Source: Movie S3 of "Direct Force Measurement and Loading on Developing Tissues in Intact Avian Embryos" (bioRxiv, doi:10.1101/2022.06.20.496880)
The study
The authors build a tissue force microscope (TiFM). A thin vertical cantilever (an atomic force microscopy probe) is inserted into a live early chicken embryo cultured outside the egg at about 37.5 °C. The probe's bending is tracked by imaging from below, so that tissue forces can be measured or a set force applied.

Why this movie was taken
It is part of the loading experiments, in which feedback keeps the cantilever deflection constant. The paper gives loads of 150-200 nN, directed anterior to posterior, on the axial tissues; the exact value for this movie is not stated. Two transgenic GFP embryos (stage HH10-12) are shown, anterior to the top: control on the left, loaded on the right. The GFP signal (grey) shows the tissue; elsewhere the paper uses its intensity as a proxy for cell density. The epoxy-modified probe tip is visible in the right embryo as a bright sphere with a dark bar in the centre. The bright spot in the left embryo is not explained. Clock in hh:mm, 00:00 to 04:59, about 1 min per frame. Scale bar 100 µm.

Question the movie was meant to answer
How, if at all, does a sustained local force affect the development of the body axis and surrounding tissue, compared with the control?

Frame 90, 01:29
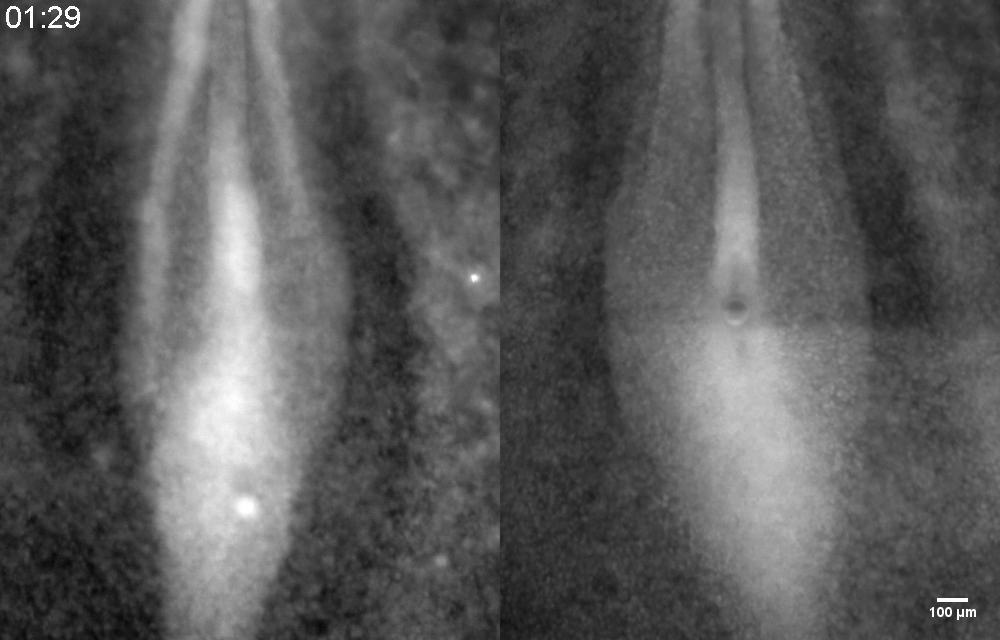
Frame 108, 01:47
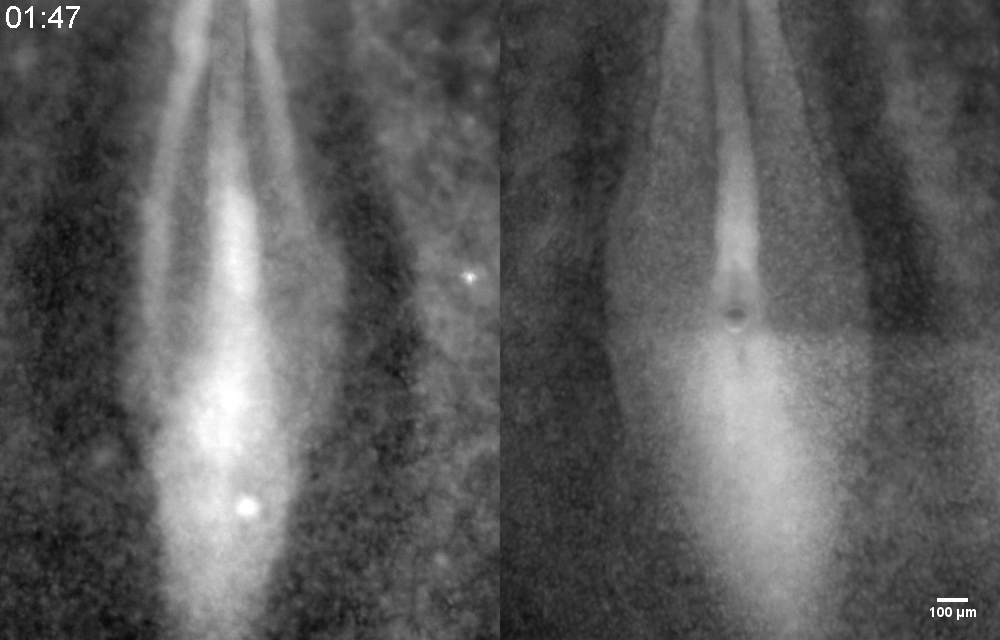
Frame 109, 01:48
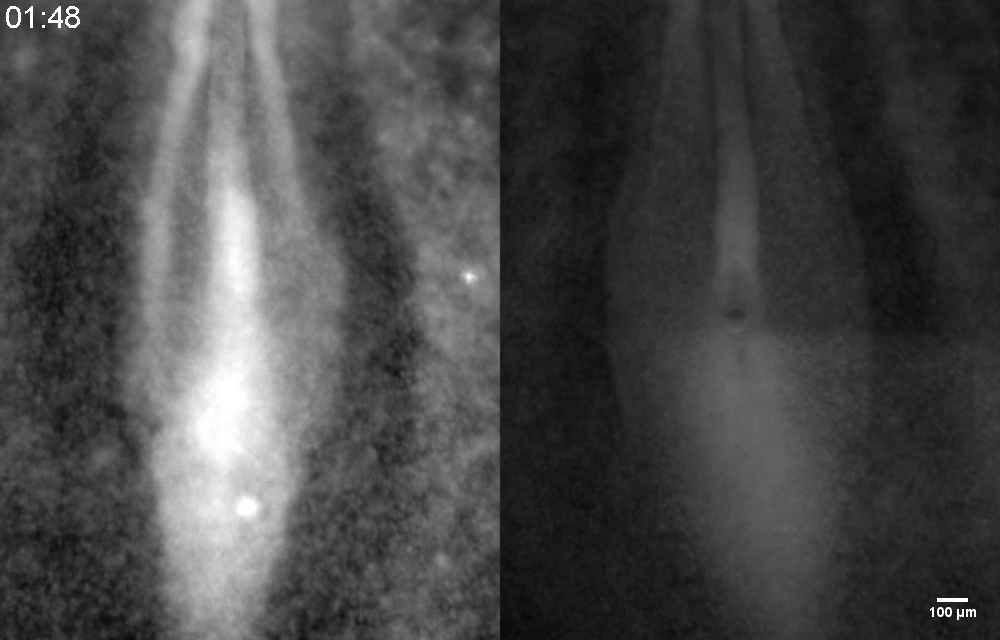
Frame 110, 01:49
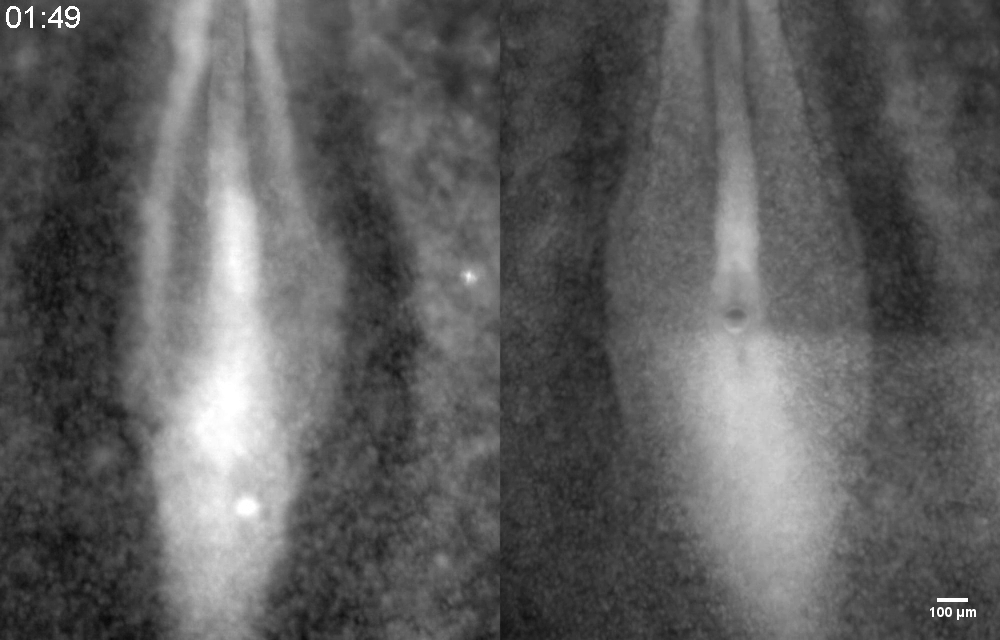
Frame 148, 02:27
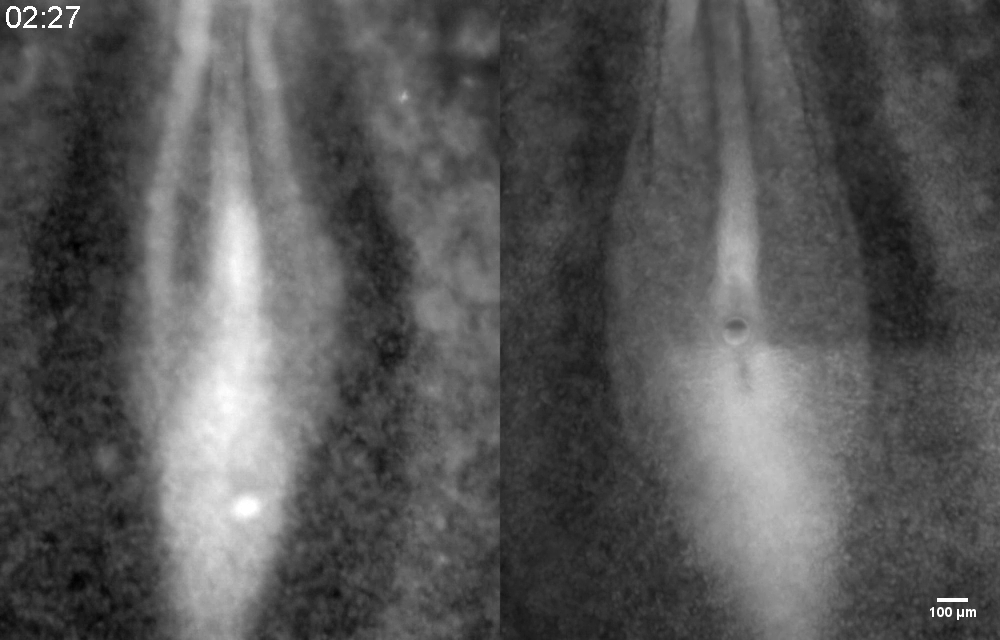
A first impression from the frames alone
Load-driven creep fades after about 80 min, while elongation continues at the control's rate. The contact retreats from surrounding tissue at 2-2.8 µm/min until about 01:20, then settles near 1 µm/min, like the control's progenitors. A constant force on a fluid of fixed viscosity should not lose its effect this way. Possible causes are that the stretched axis stiffens, that lateral coupling takes up the load, that the probe reaches a feedback or travel limit and becomes an anchor, or that the tip loses grip. If the cause is stiffening, the axis would resist external stretch while its own growth continues, which would be a useful mechanical property of axis elongation.

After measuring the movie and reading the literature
Pulled chick tail slows abruptly after 80 minutes
In one chick embryo, a probe pulling on the tail moved about twice as fast as a control embryo's natural growth for 84 minutes, then dropped to about a third above it and later stopped in the camera view, but with no force record the movie cannot show whether the tissue resisted or the instrument pulled less.

The deciding test, a record of holder position and deflection, is not published, and a stepped load with release cannot be run on a movie. What follows is one loaded embryo against one control; the only other loading movie does not repeat the result (0 of 1).

The slowdown is real. The probe pulling the tail advances at 3.1-3.5 µm/min for 80 minutes, slows sharply near minute 84 and is almost still in the camera view after about minute 176. Measured against the embryo, its retreat from extraembryonic tissue falls from 2.25 to 1.15 µm/min and from adjacent presomitic mesoderm from 1.67 to 0.85. A step at 84 minutes is the best fit for all eight tissue references, though barely visible against far-anterior neural tube. Relative to extraembryonic tissue the loaded embryo goes from 1.95 times the control to 1.39 and 1.29 times; by other references the control catches up or passes it. The control also slows early, by less.

The cause is untested. The first reader assumed constant force. Feedback is described, but no force trace for a loading run is shown. For the last 100 minutes the tip stays fixed to 0.07 µm/min while tissue beside it flows forward, as past an anchored post; the later relative motion would then be mostly the embryo's own. But control progenitors are also nearly still then.

A straight brightness edge behind the tip, probably the chip, gives a rough check. Its gap to the tip widens at the start, dips by about 16 µm between minutes 53 and 98, then widens again. The dip fits a weaker drive; the later widening does not. Edge and tip advance another 90-110 µm, so a hard stop at 84 minutes is excluded.

In the other loading movie the probe slows early, speeds up, pauses for 20 minutes, then runs away. Little recoil follows release, against a large elastic store, and its longer travel speaks against a simple shared travel limit.

I lean to a weakening drive (about 45%) over creep meeting an elastic restraint (about 33%), without strong grounds for either. The nearest work I opened, PMC11466625, shows pulled axes elastic in front, plastic behind, and slower after stretching. Slowing during a sustained pull is what remains new, and the source does not report it in the parts read.

One practical consequence: by my measure tip retreat from extraembryonic tissue is 145 µm/h in the first 84 minutes but 94 over the whole run (control 61), so a loaded speed depends on the averaging window. The authors' length measure differs.

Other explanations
1) Force held; viscoelastic axis reaches an elastic restraint, possibly strain-stiffening; about 33%. For: gap proxy not clearly lower late; neural tube 70 px ahead of the tip narrows 158 to about 130 µm, mostly within 100 min; axis reported elastic in front and plastic behind. Against: step slightly better than exponential; S4 does not plateau and after release the neural tube well ahead of the probe moves back only about 0.3 µm/min for 15 min.
2) Active braking by reduced progenitor influx; about 10%. For: pulled embryos slow in PMC11466625. Against: that follows release, and here the rate does not fall below control by the EE measure.
3) Tip loses grip; about 5%. Against: progenitor tissue behind moves within about 0.5 µm/min of the tip throughout, and the tip stays at the neural tube end. For: progenitors run slightly ahead of the tip after 84 min (0.2-0.5 µm/min).
4) Ordinary developmental or culture slowing shared with the control, or drift/focus; about 7% as whole cause. For: control progenitors also slow early. Against: control falls by about a third, loaded by about half; the drop survives subtracting EE, PSM and adjacent neural tube; PSM sharpness is steady across 84 min and no jump is seen at frames 76-95.

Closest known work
Nearest: PMC11466625 (opened, passages): HH10-12 embryos pulled for 1-2 min show elastic recoil in front, about 200 µm stable extension, then slower elongation. Left as new here: slowing during a sustained pull, in one embryo, cause unknown.
PMC10259510 (opened, passages): published version; average acceleration only.
PMC7487363 (opened, passages): HH10 quail tissue is a Zener solid, creep time 1.3 s; same kind of saturating creep, far shorter.
PMC10241863 (opened, passages): high vitelline-membrane tension stalls elongation; no axial load.

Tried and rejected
First probe track locked onto the wrong dark feature and was discarded (redone).
Edge gap as force record: scatter between fits and columns too large for a verdict.
Lurches every 5 frames: after 84 min most tip motion falls in one frame of five (0.97 v about 0.08 px); after 176 min tissue lurches forward at the same phase. Absent from all 4 control regions tested. Actuation, acquisition or earlier compression of this clip cannot be separated; not used. Speeds are the same from any of the five phases.
S4 track: frame 34 and two single jumps at frame 32 (PSM left 4.6, progenitors 7.2 µm/min) look like lost tracks or probe shadow and are not used.

